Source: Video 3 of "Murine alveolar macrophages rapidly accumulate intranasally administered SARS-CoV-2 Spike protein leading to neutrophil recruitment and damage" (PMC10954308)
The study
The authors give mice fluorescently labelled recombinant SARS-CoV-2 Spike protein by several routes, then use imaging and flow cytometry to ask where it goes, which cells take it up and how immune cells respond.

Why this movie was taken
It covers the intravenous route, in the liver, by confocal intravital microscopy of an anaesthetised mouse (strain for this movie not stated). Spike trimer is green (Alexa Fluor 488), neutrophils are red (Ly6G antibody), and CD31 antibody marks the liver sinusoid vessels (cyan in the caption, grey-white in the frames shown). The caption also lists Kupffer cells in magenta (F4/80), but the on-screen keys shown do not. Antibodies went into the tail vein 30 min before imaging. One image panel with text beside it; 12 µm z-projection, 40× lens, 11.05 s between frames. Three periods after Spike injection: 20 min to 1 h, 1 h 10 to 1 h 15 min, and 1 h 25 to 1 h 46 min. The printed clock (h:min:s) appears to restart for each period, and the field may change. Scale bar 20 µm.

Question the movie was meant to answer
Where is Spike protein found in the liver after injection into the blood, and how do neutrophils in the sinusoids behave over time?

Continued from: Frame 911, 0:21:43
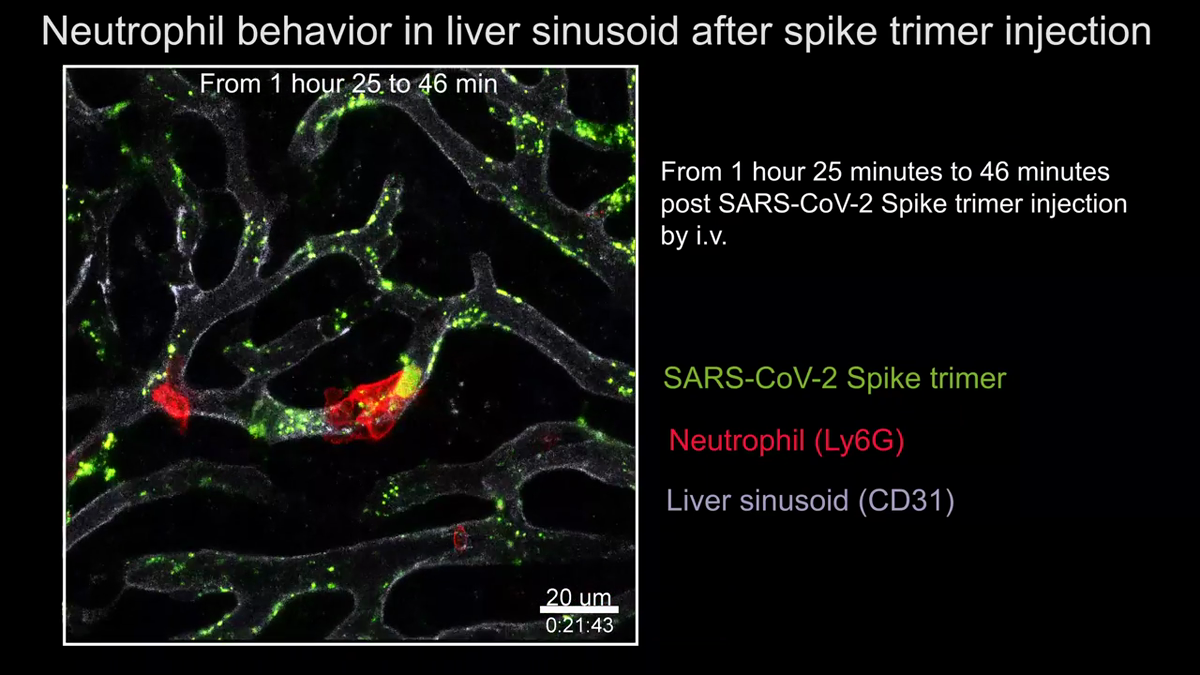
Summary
Liver sinusoids expose blood proteins to endothelium and resident macrophages while neutrophils move through the same narrow channels. By 20 min after injection, Spike sits mainly in puncta along the CD31-lined walls and in larger deposits, possibly Kupffer cells, with little diffuse lumen signal. Other work assigns soluble macromolecules mainly to the endothelium and larger particles to Kupffer cells (PMC8542980). Neutrophils alternate between crawling at roughly 5-20 µm per minute, stops of minutes, and jumps of 20-80 µm within one or two frames, which imply transport by flow. In the first period, one arrests beside a deposit from about 0:03:55, balloons and shrinks by 0:18:15, and is lost from view by 0:25:18, probably having broken up. Others stop at a central deposit (0:21:23-0:37:22) or at the first deposit (0:35:42) but move on. In the second period, a new field, some neutrophils pass while Ly6G-positive material stays at Spike-rich sites; one round cell gains Spike-channel signal as its Ly6G fades slightly. In the third, another new field, a roughly 30 µm aggregate already sits under a Spike-rich cap and stays for 21 min, while single neutrophils approach, turn back, sometimes rejoin, or hold at junctions. Differences between periods are not a time course.

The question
Partly answered. Location is clear: Spike lies along sinusoid walls and in larger deposits in all three periods (first-period 0:00:00 and 0:18:15; second-period 0:00:00; third-period 0:21:43). Which cells hold it is not clear, because F4/80 is not identifiable and projection overlaps depths. Neutrophil behaviour is well shown: crawling, flow-like jumps, reversible arrest, stretching, reversal, and a stable aggregate touching Spike-rich material (third-period 0:03:59, 0:21:43). Stops also occur without a large deposit (first-period 0:22:41-0:28:04 and 0:26:13-0:31:03). Neutrophil uptake is unproven; the best candidate, the round cell in the second period, may be dying or engulfed. Without a pre-Spike or control-protein recording in liver, and with changing fields, the movie cannot show that Spike causes arrest or clustering. The paper's PBS comparison is in cremaster muscle, after local injection and hours later, so it does not fill this gap.

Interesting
1. Detectable Spike puncta in the first field roughly double, from about 115 at 0:00:00 to about 220 by 0:18:00, then level off near 250, while CD31 dims. The wall may still be capturing Spike, or endosomes may be concentrating it. Confidence is moderate: a general brightening of the display would not dim CD31, but the tissue drifts. In other mice, whole-body signal over the liver region also rose slightly after about 30 min (PMC8609008). Test: count puncta in full z-stacks alongside blood Spike levels and an endosomal label.

2. A neutrophil arrested beside a deposit forms a lobe outside the CD31 outline and shrinks from about 8 to 4 µm (0:09:29-0:25:18). This could be death followed by macrophage clearance, or failed exit through the wall. A similar 5 µm lobe swells from the third-period aggregate and is gone by 0:05:45. Confidence is moderate for breakup, low for cause, because the pieces flicker in depth. Test: add annexin V, a DNA dye and F4/80, with a control protein and an isotype antibody, since anti-Ly6G itself may affect neutrophils.

3. A neutrophil reaches the third-period cluster, crawls away, then returns (0:03:59-0:11:57). Local attraction may be weak or intermittent. Confidence is high for the reversals, assuming correct tracking, but low for attraction. Test: track photoconverted neutrophils with a flow tracer, block chemokine receptors or integrins, and deplete Kupffer cells.

